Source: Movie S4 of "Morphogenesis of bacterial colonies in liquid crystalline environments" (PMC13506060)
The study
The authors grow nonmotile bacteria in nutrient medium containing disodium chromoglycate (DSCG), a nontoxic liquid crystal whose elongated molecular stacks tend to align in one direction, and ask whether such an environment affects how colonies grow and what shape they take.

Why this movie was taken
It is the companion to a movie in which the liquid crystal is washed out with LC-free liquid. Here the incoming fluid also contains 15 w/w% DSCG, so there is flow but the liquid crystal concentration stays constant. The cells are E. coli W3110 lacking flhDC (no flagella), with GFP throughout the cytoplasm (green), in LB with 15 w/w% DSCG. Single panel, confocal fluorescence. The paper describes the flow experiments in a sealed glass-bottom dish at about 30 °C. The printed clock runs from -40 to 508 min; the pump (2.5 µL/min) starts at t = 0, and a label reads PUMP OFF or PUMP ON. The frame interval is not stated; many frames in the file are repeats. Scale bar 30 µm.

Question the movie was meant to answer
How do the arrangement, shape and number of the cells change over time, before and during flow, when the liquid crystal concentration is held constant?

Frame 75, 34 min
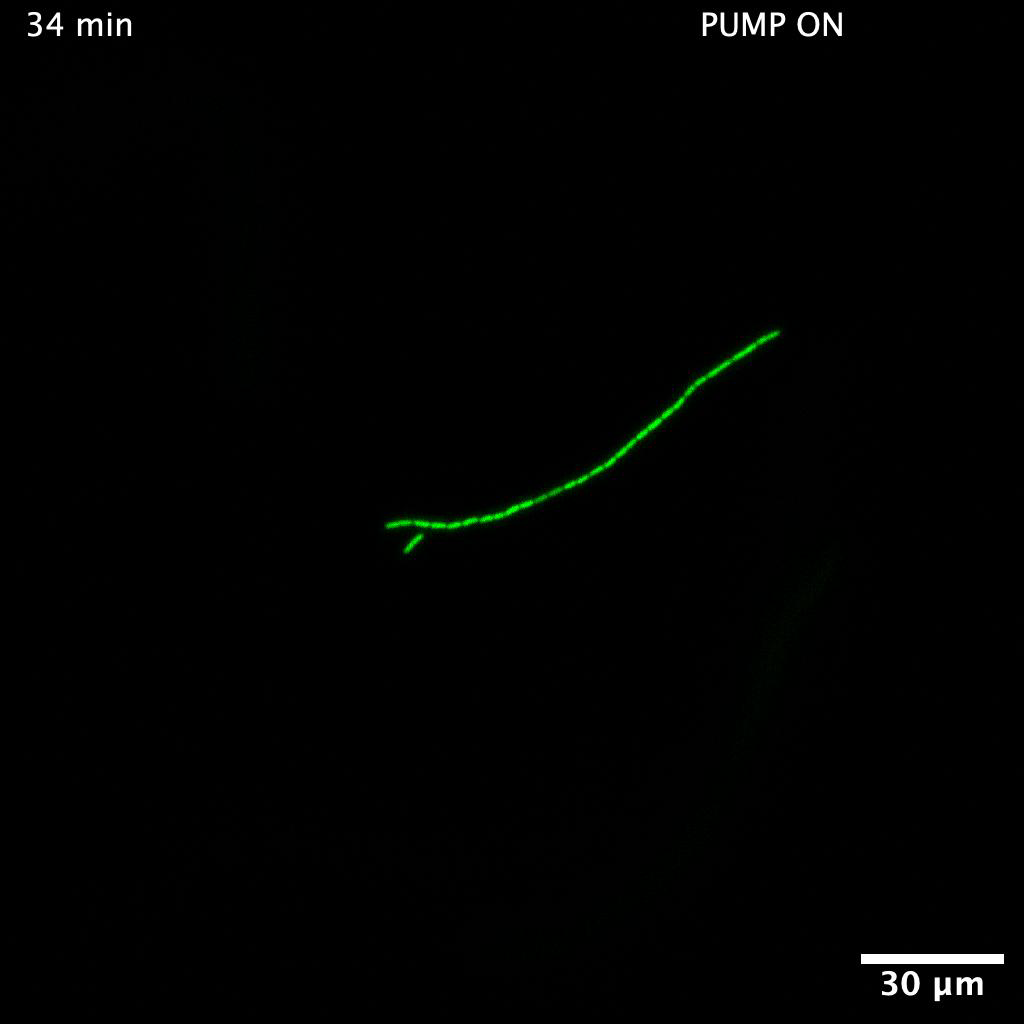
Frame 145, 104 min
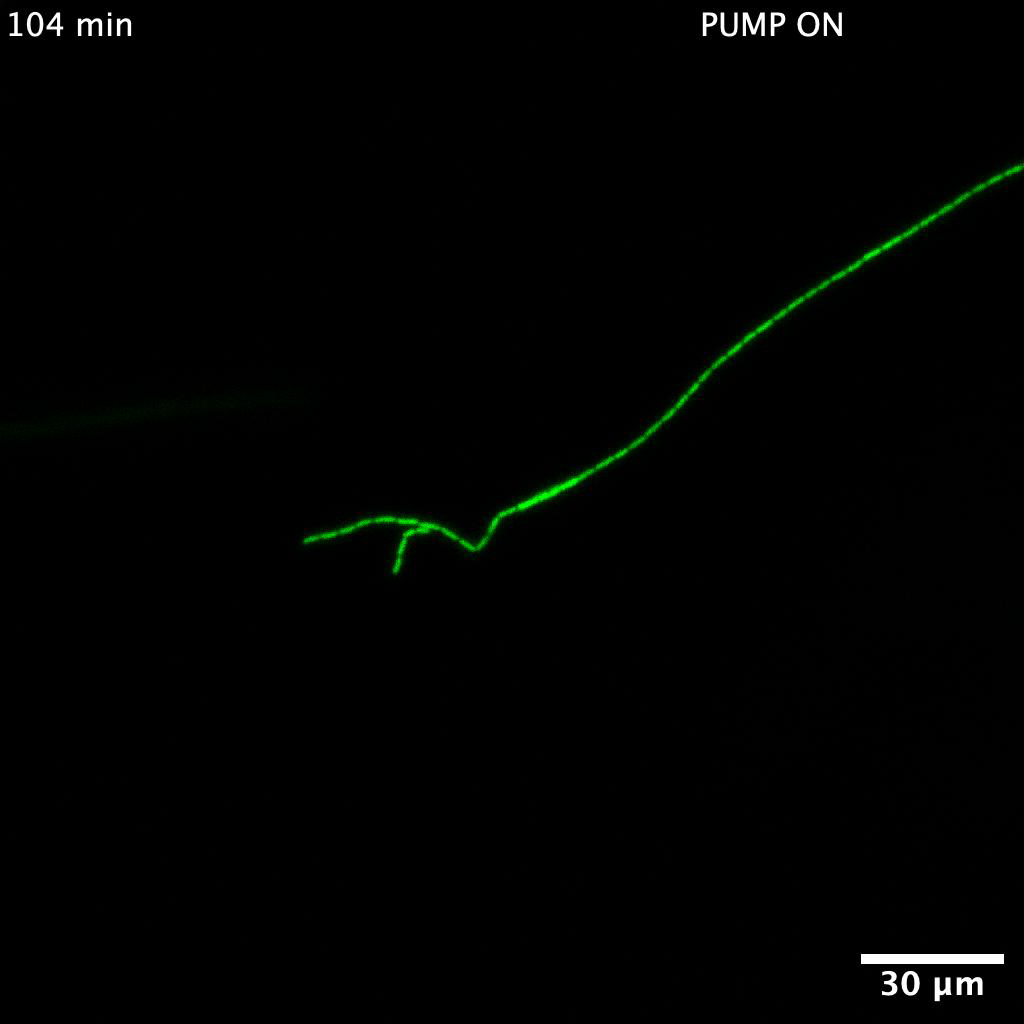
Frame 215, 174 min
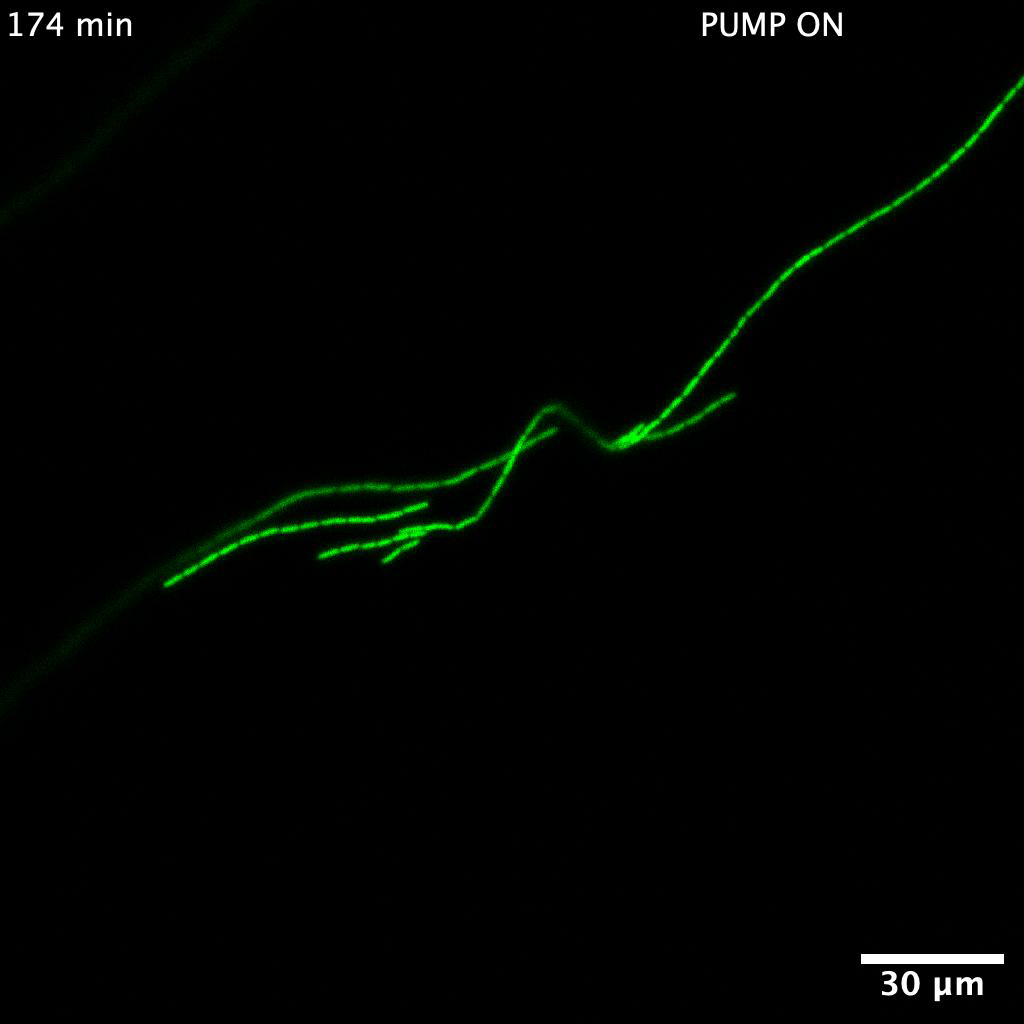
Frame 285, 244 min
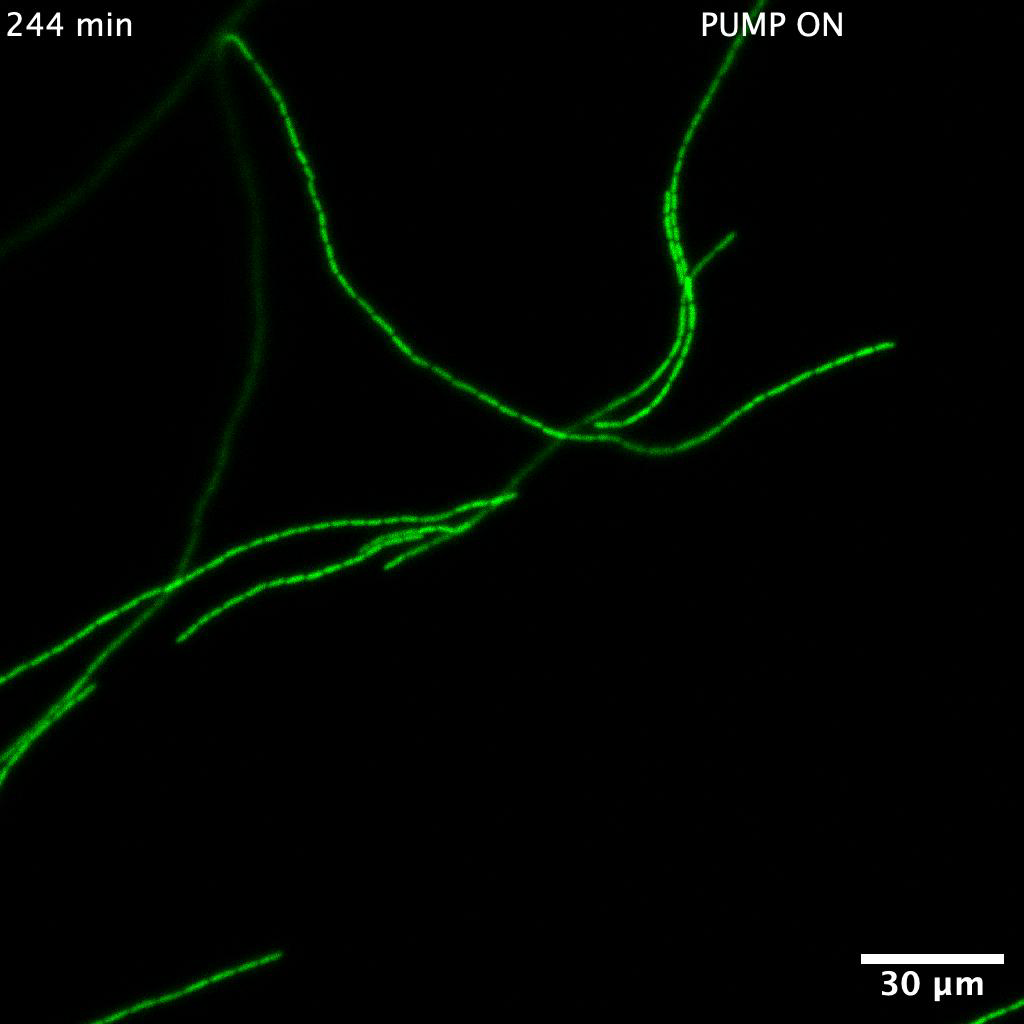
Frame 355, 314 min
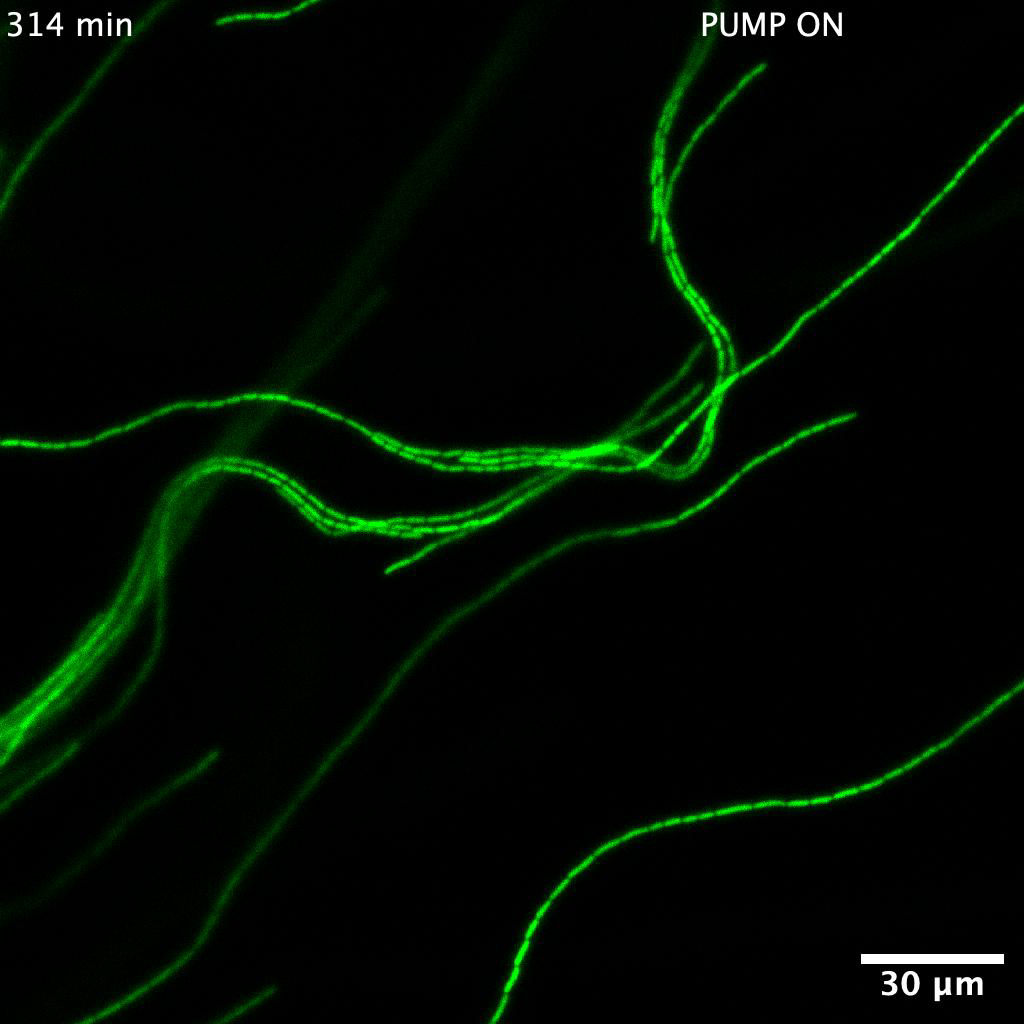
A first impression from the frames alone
One free cell pole stays almost fixed for hours while everything around it moves: a possible surface anchor at the founding end. Seen: after breaking off by 22 min, this piece keeps its outer free pole at nearly the same place. By eye, the pole stays within about 2-3 µm from roughly 116 to 351 min, more than four doubling times. It shifts under about 10 µm from the kinked end's position at -40 min. Meanwhile neighbouring chains sweep, fold and recoil by tens of µm under flow. Established: a free growing chain with uniform drag should push both its ends outward, and a short piece should be among the easiest to carry. Inference: this pole may be stuck to the glass or to a liquid crystal defect, so growth leaves only from the other side. That would explain the kink steepening before flow, the break there, the chain end then sliding past the stuck piece, and later folding around this spot. Some folding credited to drag or liquid crystal elasticity would then come from a point anchor. Tracking is by eye across contact sheets.

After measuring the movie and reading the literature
One bacterial tip stays stuck while chains grow
One end of a short piece broken off a bacterial chain stays within about 2 µm for four hours, and for at least the first two hours the piece lengthens only from its other end, which fits the paper's own statement that chain ends get temporarily pinned to the chamber surface.

What cannot be shown comes first. A single-plane movie does not reveal whether this pole touches a wall. The claim that it caused the original kink fails: while the kink steepened the pole moved 4.2 µm outward and the corner only 2.1 µm. Whether the pole shaped later folding is untested.

What is seen is one pole that hardly moves. A growing chain free at both ends should push both ends outward; one stuck at an end should lengthen from the other. In Movie S4 the outer pole of a broken-off piece stays within 2.2 µm of its median position (rms 0.93 µm) over frames 153-392, on a track with no step above 4.1 px. Over frames 153-270 the piece lengthens from 3.4 to 15.1 µm; its inner end moves 11.5 µm and its outer pole under 1 µm, against about 5.9 µm each for symmetric growth.

Counts limit the claim. Among end tracks of at least 100 frames, 1 of 4 is stationary, and it is this pole; among tracks of at least 30 frames, 7 of 31 have equally small scatter, so brief stillness is common. The tracks are not all independent.

Other measurements also go against a simple anchor. The pole moved before the first break and again by several micrometres between frames 105 and 153. Only after the second break, at about 112 min, does it hold. The chains just above it are stationary too, and their small movements correlate weakly with the pole's (r about 0.35, n = 62), with a slow 2.5 µm pole drift. Stage jitter or coupling to this hub could explain that, so I lowered the probability of wall pinning to about 75%.

In S3, 1 of 3 end tracks of at least 60 frames and 6 of 16 of at least 30 are as still. S2 was judged only by eye, and S1 forms no chains.

The source paper reports the phenomenon: chains often have at least one endpoint transiently pinned to a surface, a fixed-free chain is modelled, and Figs. S6 and S8 show wall proximity and marked pinned ends. Fig. S3 is only a schematic of end height. Stronger old-pole adhesion of E. coli, without liquid crystal, is known from PMC5856753.

Verdict: a real, ordinary example of end pinning the authors already describe. What remains new is one measured duration, about four hours under flow, in one piece.

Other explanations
1. Holding by the neighbouring stationary hub, through contact or LC elasticity (about 17%). For: hub stationary, weakly correlated steps. Against: in frames 153-200 the piece is visibly separate, and pushing on the hub with its inner end should drive the outer pole outward.
2. Trapping at an LC defect rather than the wall (about 6%). The paper describes boojums at cell poles. No polarised channel here, so not testable.
3. Stagnation point of free symmetric growth (about 2%). Against: that lies mid-piece, whereas this is an end for two doublings.
4. Tracking artefact: rejected for frames 153-411. Across the break at 151-153 the pole's identity is inferred from position and orientation.

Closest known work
PMC13506060 (source, opened) is nearest: same organism and medium, reports transient end pinning and models it. Left as new: one measured pinning time (about 4 h, n = 1) under flow, after fragmentation.
PMC5856753 (opened for passages): E. coli adheres more strongly at the old pole, so cells grow away from it, and daughters snap into new positions after division. Differs: no liquid crystal.
PMC6274349 (opened for passages): adherent filamentous E. coli keep position and elongate under flow, fimbriae-mediated. Differs: filamentous cells, no liquid crystal.

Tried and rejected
Pixel differences could not identify repeated frames. Early tip trackers lost the tip or jumped to a passing chain near frame 209; replaced by the endpoint tracker. First all-movie endpoint script returned nothing; rerun in checks. Length tracer merged with neighbours at frames 207 and 273, discarded. A chain at the top edge was considered as a second anchor and rejected: its body bend stays but its free end grows outward. Hub registration drifts 17.8 px in x, which may be sliding or cumulative registration error, so it is not used to prove that individual hub cells are fixed. Cause of the kink by this anchor: rejected.

